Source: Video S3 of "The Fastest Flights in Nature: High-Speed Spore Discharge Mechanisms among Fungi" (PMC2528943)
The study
The authors use ultra-high-speed video microscopy to film spore launch in four fungi that grow on dung, to measure launch directly and test models of air drag. They also analyse the chemistry of the cell sap to ask what generates the pressure behind discharge.

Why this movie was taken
It is the recording for one of the four species, the zygomycete Pilobolus kleinii (strain ATCC 14499, grown on rabbit dung agar; no treatment). This fungus makes a bulbous, fluid-filled stalk (sporangiophore) carrying a spore-filled sporangium. The movie is a single greyscale view with no fluorescent marker. The camera ran at 50,000 frames per second, which is 20 µs per frame if the file keeps every recorded image; this is not stated for its 287 frames. No clock or scale bar is visible in the first and last frames, and the scale of the movie is not given.

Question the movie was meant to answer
How does the sporangium leave its sporangiophore, how does it move, and what happens to the sporangiophore and its contents?

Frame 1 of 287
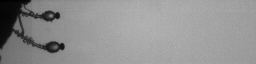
Two sporangiophores of Pilobolus stand loaded and unfired, each a single turgid, coenocytic cell growing from the dark mass at the edge, presumably the dung agar. Each has a slender stalk that swells into a subsporangial vesicle, capped by a small, opaque sporangium packed with pigmented spores. The vesicle is smooth and taut, and light refracted through its clear contents makes a bright patch inside it; in living Pilobolus this lens effect helps the stalk aim toward light. The round beads along both stalks are probably exuded droplets, a common sign of a well-hydrated, pressurised sporangiophore.

From other work, osmolytes in the sap draw in water and build a turgor of several atmospheres, which stretches the vesicle wall elastically. The wall eventually splits along a weak ring just beneath the sporangium. The wall then recoils and drives sap out as a jet, carrying the sporangium away whole rather than scattering its spores.

In this frame both sporangia are still seated on their vesicles, with no gap and no escaping sap, so the energy is still stored. The recording can now show where the junction fails, how fast the sporangium leaves and slows in air, and how the emptied stalk and its sap behave.

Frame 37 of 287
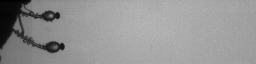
Both sporangiophores remain loaded and the system has not visibly changed: each sporangium still sits on its vesicle, the vesicles keep their taut outline and bright refracted patch, and no sap has escaped at the junction. The stalks and the droplets on them also hold still, so no slow swelling or leaning toward release can be resolved at this scale.

If every recorded image was kept, these 36 frames cover only about 0.7 ms. That is far too short for water uptake or wall growth to alter the cell noticeably, because turgor in these sporangiophores is built up over hours. The stillness therefore says that the vesicle wall and the ring beneath the sporangium are holding the pressure in near balance. It cannot tell us how close that ring is to failing; any weakening of the wall there would probably be molecular and invisible in this view until it splits.

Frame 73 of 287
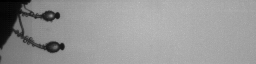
Both sporangiophores are still holding their pressure: each sporangium remains seated on its vesicle, the vesicle outlines are unchanged and no sap shows at either junction. The stalks and their droplets have not shifted either, so neither cell is visibly deforming in advance of a split. If every recorded image was kept, only about 1.4 ms has passed since the start, so this fits a wall under steady load but says little about slower preparation for release.

A smooth, droplet-free filament runs from the base of one stalk to the other and also holds still. It is probably another sporangiophore without a visible vesicle, perhaps young or already spent, but the view cannot settle which. Because it touches or overlaps the neighbouring stalk, it could later show whether recoil from a discharge is passed along to other structures.

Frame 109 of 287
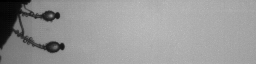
Neither sporangiophore has fired or visibly changed: both sporangia stay seated, the vesicles keep their full outline, and no sap leaks at the junctions. The stalks, their droplets and the filament between them also hold still, so no mechanical disturbance is reaching either cell through its neighbours or the substrate.

If every recorded image was kept, about 2.2 ms has now passed. The intact junctions and undiminished vesicles show that neither cell is venting pressure through a leak large enough to see. That matters because sap lost early would let the stretched wall relax and waste energy meant for the launch. The ring beneath each sporangium is therefore probably still sealed all the way round, although a very small crack or molecular loosening of the wall would be missed at this resolution.

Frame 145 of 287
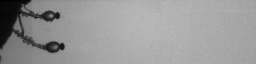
Both sporangiophores are still loaded and have not visibly changed by the halfway point of the recording: each sporangium stays seated on a full vesicle, and the stalks keep their posture. The air in front of them also stays clear of any sporangium or sap droplet, so nothing has been fired into view by these cells or by any neighbour outside the view.

If every recorded image was kept, about 2.9 ms has now passed. The wall and its sealed junction are carrying the load with no visible creep, which fits an elastic store waiting for a threshold failure rather than a gradual opening. It does not prove that, because slow loosening of the ring beneath the sporangium could have begun long before filming and would be too small to see here. Nor does the stillness show which of the two cells, if either, is closer to firing.

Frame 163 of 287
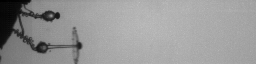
The lower sporangiophore has fired, turning stored wall tension into motion. Nothing moves until frame 156. At frame 157 the sporangium edges forward on a broader neck, and by frame 159 it already moves at about 0.95 of its top speed, so nearly all its acceleration fits into about two frames (40 µs if all images were kept). That brevity agrees with the 10 to 30 µs reported for the sporangium breaking free in this species (PMC4959704). It leaves intact.

Sap escapes as the junction opens. At frame 158, with the sporangium barely advanced, a thin sheet already stands out sideways around its base and a liquid column joins it to the vesicle. The sheet first spreads sideways at least as fast as the sporangium flies, then slows and beads at its rim. It is probably sap vented through the split or deflected by the sporangium's base; either way, not all the momentum goes forward.

The vesicle shortens along its axis by roughly a fifth while staying about as wide, which fits a recoiling wall squeezing out sap. It starts backward as the sporangium leaves, at about 0.6 of its speed, probably by reaction to the expelled sap and sporangium, and bends the stalk while the stalk's base barely moves. The neighbouring cell stays loaded, so this shock has not triggered it.

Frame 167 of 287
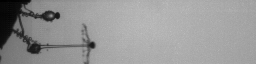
The sporangium is now coasting rather than being visibly accelerated: it advances by nearly equal steps, still whole, with no resolvable air braking over about 80 µs (if every image was kept). The sap column behind it lengthens and thins toward the front, stretched between the departing sporangium and the retreating vesicle. It remains continuous, but whether it still pushes is unclear.

The sap thrown sideways moves forward more slowly than the sporangium, so it trails as a swept-back skirt while still widening. The sheet opens into strands and beads, probably as surface tension pulls thinning sap together.

The vesicle keeps driving back toward its base, folding the stalk sharply beneath it. It turns darker and more angular as its bright refracted patch fades, which fits a depressurised, wrinkling wall, though tilting could contribute. Tiny droplets stay almost in place as it withdraws, probably surface beads or sap shed during the recoil. The neighbouring cell remains loaded.

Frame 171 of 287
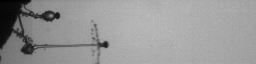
The sporangium is outrunning the sap that launched with it. It still moves forward in nearly equal steps, so over another 80 µs (if every image was kept) neither sustained thrust nor air drag changes its speed measurably. The skirt of deflected sap travels at only about two-thirds to three-quarters of that speed, and a thick neck is drawn out between the sporangium's base and the skirt. This neck is probably sap wetting the base, perhaps with mucilage, stretched because its rear moves more slowly. It would add mass to the projectile if it stays attached.

The skirt still widens slowly while breaking further into beads. The column behind stays unbroken but thins, so any sap still leaving the vesicle is not visibly speeding the sporangium.

The vesicle keeps retreating, now more angular, and folds its stalk further. The tiny droplets beside the column drift slowly backward, at about a fifth of the sporangium's speed. They came away from the vesicle's shoulder as it withdrew, where the surface is bumpy, so they are probably surface droplets left behind by the recoil, though sap shed near the mouth cannot be excluded. The neighbouring cell remains loaded.

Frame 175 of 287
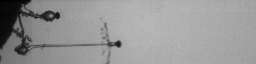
The recoiling stalk is leaving its own surface droplets behind. As the stalk swings back with the vesicle, a pair of large clear droplets that had sat on it stays hanging almost still in the air. Their inertia outlasts their grip on the wall, which supports reading the stalk's beads as loosely held liquid rather than part of the cell.

The sporangium coasts whole in nearly equal steps over another 80 µs (if every image was kept). The beaded skirt moves at roughly 0.7 to 0.8 of its speed, so the liquid neck bridging them keeps stretching. A bright core opens along this neck, and its rear swells into a rounded knob. The core is probably light refracted through a smooth column of clear sap, though a hollow film is possible; the knob may be slower sap piling up where column, skirt and neck meet.

The vesicle retreats at about half the sporangium's speed. Near its mouth the column is broader and bends as the mouth swings out of line, so sap there can no longer push straight along the flight path. The vesicle's outline looks rounder again, with a faint lighter patch inside, so tilting and overlap with the folded stalk probably contributed more to its earlier angular, dark look than I suggested. The neighbour remains loaded.

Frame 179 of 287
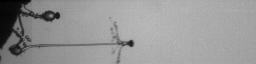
The sporangium is now towing part of its sap along and paying for it. It flies whole, but its steps have shortened to about 5% below their peak (across about 300 µs if every image was kept). The skirt's outer beads keep lagging at roughly 0.7 to 0.8 of its speed, but its inner strands now bend forward into the neck and nearly keep pace, so momentum is probably passing from the sporangium to this slower sap. The neck's forward part has almost stopped stretching, so its lengthening is confined to the rear. There, the rounded knob draws out into strands and the bright core shortens. Cohesion and surface tension probably hold this sap to the sporangium's base; mucilage could help.

The vesicle still retreats at about half the sporangium's speed, folding its stalk further from the droplets left hanging where it used to lie. One of the tiny droplets shed near the mouth now touches or overlaps the column as a side spur. It keeps the slow backward drift it had while free, so it does not report which way sap flows inside the column, which remains unbroken. The neighbour stays loaded.

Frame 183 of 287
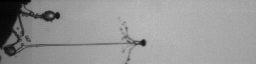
The sporangium and the sap behind it now travel as one projectile. It flies whole, still about 5% below its peak speed. The neck has stopped stretching: its bright core keeps a nearly constant distance from the sporangium's base, so this sap shares its speed and adds to the launched mass. The outer beads still travel at only about three-quarters of that speed, so the strands between them and the neck are drawn out, with inner parts pulled into line and a bend where they meet the slower sap. The skirt has reached its greatest width and its rim begins to move back toward the flight path, so tension in the strands is probably overcoming the sideways momentum. The same tension would pull back on the sporangium and could explain its lost speed. The former knob is now a short trailing strand.

The vesicle retreats slightly more slowly, at about 0.4 of the sporangium's speed, perhaps because the folded stalk resists or its momentum is being lost. The column stays unbroken, and the small droplet against it keeps drifting backward. The neighbour remains loaded.

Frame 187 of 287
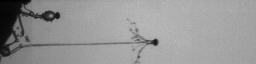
The skirt is being reeled in while the sporangium pays in speed. The outer beads, lagging with their branches swept further into line, move closer to the flight path, while the sporangium flies whole at about 7% below its peak speed. Strand tension would do both, though air drag could contribute. The sap bound to the sporangium keeps pace, with the bright core still close behind its base. Sap beyond this neck is dividing into droplets: the short trailing strand gathers into a bead with a smaller one behind it, at about four-fifths of the sporangium's speed. Surface tension is probably drawing the stretched strand together, so less of this sap may stay with the projectile.

The vesicle retreats at about 0.4 of the sporangium's speed without clear slowing, and begins to overlap the substrate's outline. Contact cannot be judged from this view. The broad, clear column at its mouth lengthens; it is probably stretched by the withdrawing cell, though residual outflow could contribute. A droplet shed by the stalk settles against this column at its bend. The thin column stays unbroken and the neighbour remains loaded.

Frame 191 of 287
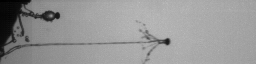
Surface tension keeps winning over the sideways momentum of the sprayed sap. The skirt goes on closing inward: its beads shift toward the flight path as they move forward at about three-quarters to four-fifths of the sporangium's speed. The strands tying them to the neck are probably pulling them in as they straighten; air drag may help slow the outward spread. The former trailing bead approaches a skirt strand, though in this projection overlap cannot be told from fusion.

The sporangium flies whole, now about 8% below its peak speed, which fits a steady pull from the sap it tows. Its neck and bright core stay at constant length, so the bound sap remains part of the projectile.

The vesicle keeps retreating at roughly half that speed and is passing out of view. The droplets resting against the column near its mouth fade into its outline, and the broad column tapers, fitting sap drawn out by the withdrawing cell. The long column remains continuous, and the neighbour stays loaded.

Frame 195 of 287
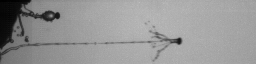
Surface tension has finally cut the sap column, ending the liquid link between the sporangium and its spent sporangiophore. Beads had formed along the column. It parts first just ahead of one near mid-length, then behind it, leaving a free droplet between widening gaps. This fits capillary break-up of a thinning thread; stretching probably delayed it by smoothing growing bulges. The droplet drifts forward at a little over a third of the sporangium's speed, which fits a column drawn out between a fast front and a backward-moving cell.

The sporangium is now about 10% below its peak speed. Its steps do not change as the column parts, so the column itself was neither pushing nor braking it measurably. The sap strands still tied to its base are a likelier brake. Its bound sap stays in place while the skirt continues closing inward.

The vesicle is now essentially out of view. Near it, the broad remnant becomes wavier, probably as its sap gathers under surface tension while the cell withdraws. The neighbour remains loaded.

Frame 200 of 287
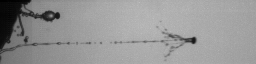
Surface tension is now dividing the severed sap column into a row of free droplets. The first gap widens and new breaks appear mainly behind it, while the forward part is beaded but still largely threaded together. The column keeps a speed gradient: beads nearest the spent cell barely move, the first free droplet drifts forward at about 0.4 of the sporangium's speed, and the thread's end ahead of the gap moves at about two-thirds. Continued stretching explains much of this, with capillary recoil probably adding to the gap. Near the cell, sap gathers into larger, clear beads, probably because the column was thicker there.

The sporangium coasts whole in nearly equal steps, about a tenth below its peak speed. Its neck stays the same length, so bound sap continues as payload, but the bright core dims and shortens as converging skirt strands probably crowd against the neck. The skirt's beads lag at about four-fifths of that speed and keep closing inward. The broad remnant straightens sideways near the substrate, and the neighbour stays loaded.

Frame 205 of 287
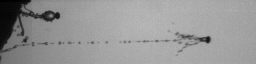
Surface tension has now divided nearly all the rear column into separate droplets, with breakage spreading toward the spent cell through its thicker, slower part. As beads there pinch free, they first draw in along the thread and then become briefly taller across it than along it. That overshoot fits sap with low, nearly watery viscosity, in which inertia carries the recoiling liquid past a sphere. The droplet nearest the cell even drifts slightly backward, while the first free one still moves forward at about 0.4 of the sporangium's speed. The forward thread remains partly connected.

The sporangium flies whole and has now lost about 12% of its peak speed, while the skirt it tows moves faster than before: outer beads close inward at roughly 0.8 to 0.9 of the sporangium's speed. That exchange fits strands passing momentum from the sporangium to its lagging sap. The neck holds its length, with a shorter bright core near the sporangium's base. Strands on one side crumple into a clump, probably drawn together by surface tension, though overlap may contribute. The neighbour stays loaded.

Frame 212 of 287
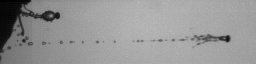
The severed column is now almost entirely free droplets, and their motion shows how sap momentum was split between projectile and cell. The droplets nearest the spent sporangiophore drift slowly backward, those further out move forward progressively faster, and the front of the partly threaded column reaches nearly 0.9 of the sporangium's speed. The sideways remnant beside the substrate has also broken up, so surface tension has cut the last visible sap link to the cell. The nearest large droplet, tall earlier, rounds and then becomes slightly wider along the column. This swing supports inertial oscillation in a low-viscosity sap.

The sporangium flies whole at about 14% below its peak speed. The bound neck keeps its length, while the skirt closes inward quickly: its lowest strand roughly halves its distance from the flight path. Its strands now form a narrow trailing bundle, probably pulled in by tension and perhaps helped by airflow, and still likely to be holding the sporangium back. The neighbour remains loaded.

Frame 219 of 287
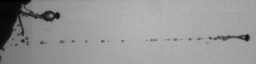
The sporangium's sideways-sprayed sap is now largely gathered into one narrow tail. The remaining skirt strands fold onto the flight path and meet as a lumpy cord, joined to the bound neck by a thin thread. The nearest lumps keep almost full pace with the sporangium, so cohesion may be adding some deflected sap to its payload. Outer beads trail at roughly 0.85 to 0.9 of its speed and still drift inward, probably carrying momentum from earlier strand tension.

The sporangium flies whole at about 15% below its peak speed, and its slowing may be easing now that most of the sap has been brought nearly up to its pace. Its neck and bright core hold their length.

In the severed column, droplets keep their speed gradient, from slow backward drift near the spent cell to about 0.85 of the sporangium's speed at the front. One rear droplet changes from tall to elongated along the column, and another absorbs its thread remnant, again fitting capillary oscillation and recoil in low-viscosity sap. The neighbour remains loaded.

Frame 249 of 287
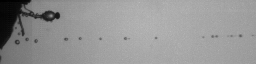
The sporangium leaves the view at about frame 222 with its bound sap, so its flight beyond this point is not recorded. The tail following it does not all stay together: a gap opens behind its leading part, and some droplets cross the flight path and fan out on both sides. One that crosses travels about 15% faster than the sporangium was moving as it left. Strand tension probably slung these droplets inward and forward before they came free, which weakens my suggestion that the gathered skirt sap joins the payload.

The column's free droplets keep nearly constant velocities for 600 µs (if every image was kept), some backward and others progressively faster forward, so air drag on them is slight. One slow droplet alternates repeatedly between tall and elongated along the path, about once every 10 frames (200 µs), with a swing that shrinks slowly, good evidence for weakly damped capillary oscillation in watery sap. Near the spent cell's former position, a backward-drifting column droplet catches a slower one, which had hung where the stalk's own droplets were left, and they coalesce, the merged drop starting tilted and then rounding.

The neighbour remains loaded despite the discharge and drifting sap.

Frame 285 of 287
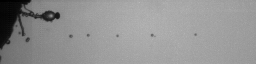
The sap shed by the spent sporangiophore now simply coasts. Over 720 µs (if every image was kept), the last tail droplets leave view and the column's droplets advance in nearly even steps. Air drag just becomes detectable on the fastest of those still in view, which move about 2% more slowly than in the previous 600 µs, while the slowest does not change. A loss that grows with speed is what drag should do. It also suggests that drag took little of the roughly 15% the sporangium lost, since a body that large should be slowed less than these droplets.

Sap driven rearward also keeps moving: the large merged drop reaches the substrate's outline, though contact cannot be judged. A smaller backward-drifting droplet alternates between tall and wide, again fitting capillary oscillation, then overlaps a nearly stationary one, probably one of those the stalk left behind. Their closing speed barely changes and both outlines stay distinct, so they are more likely passing at different depths than coalescing.

The spent cell does not spring back into view, so recovery of its posture or turgor cannot be assessed. The neighbour stays full and capped, so about 2.5 ms after the discharge it has neither fired nor visibly leaked.

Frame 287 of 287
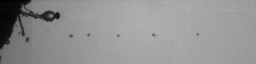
The system did not visibly change beyond continued coasting: over the last 40 µs (if every image was kept), the column's sap droplets move forward in even steps, faster the further they are from the spent cell; two frames are too few to show the slight air drag seen over longer spans. A tiny droplet stays close beside one of them at nearly the same speed, probably a satellite left when their shared thread pinched off. Near the substrate, the overlapping pair turns slightly more upright as it drifts backward. Its two parts have neither merged nor cleared each other, so passing at different depths remains only the likelier reading.

The recording ends with the neighbour full and capped, so it shows one discharge: an intact sporangium leaving with bound sap, a recoiling sporangiophore, and loose sap carrying momentum both ways. How far the sporangium flew, and how drag eventually stopped it, lies outside this view.

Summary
Pilobolus stores energy as turgor stretching the wall of a single-celled sporangiophore; other work puts this pressure near 0.55 MPa and attributes it to osmotic water uptake (PMC4959704). Times assume every image was kept at 20 µs. Two loaded cells show no change through frame 156 (3.1 ms). One fires at frames 157 to 158: its sporangium leaves whole and nears launch speed within about two frames, while sap forms a trailing column and a sideways sheet at once. The vesicle shortens and is driven backward at roughly half the sporangium's speed, folding its stalk and leaving droplets from the stalk hanging in the air (frames 171–183). By frame 183 (3.6 ms) some sap is bound to the sporangium's base and the skirt has begun to close. The column snaps at about frame 195 (3.9 ms) and has largely become droplets by frame 212 (4.2 ms), probably by capillary break-up. The sporangium leaves view at about frame 222 (4.4 ms). Droplets coast until 5.7 ms, and the neighbour never fires.

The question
The movie answers partly. The sporangium separates whole as sap escapes (frames 157–158), although the wall split itself is not resolved. Its motion is about 40 µs of acceleration, then slow loss of about 15% of its peak speed by frame 219. Towed sap probably causes most of this: lagging strands gain speed as the sporangium loses it, whereas free droplets, which air should slow more, lose only about 2% in a comparable time. The sporangiophore recoils out of view (frames 163–195), and its sap divides among payload, spray and droplets (183–287). Absolute speed, range and turgor cannot be obtained without scale, flight end or pressure data.

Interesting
1. Sap stays attached to the sporangium's base (frames 183–219). It could increase launched mass, brake the sporangium, or help it stick on landing. Attachment is clear; function is a guess. Weigh sporangia caught at different distances, and stain the bound liquid for mucilage.

2. Free droplets alternate between tall and elongated (frames 205–287), one about every 10 frames (200 µs) for seven cycles while the swing slowly shrinks, implying watery sap with weak damping. I am fairly confident. With a calibrated scale, oscillation period and decay would give surface tension and viscosity, to be compared with collected sap and matching osmolyte solutions.

3. The firing stalk folds sharply, yet the loaded neighbour does not fire and the filament that seemed to touch the stalk keeps its place. Flexible stalks may isolate neighbours from recoil, though the filament may merely have overlapped in projection. One discharge makes this tentative. Film many crowded pairs, compare firing rates after a neighbour's discharge with chance, and push stalks with a micromanipulator.

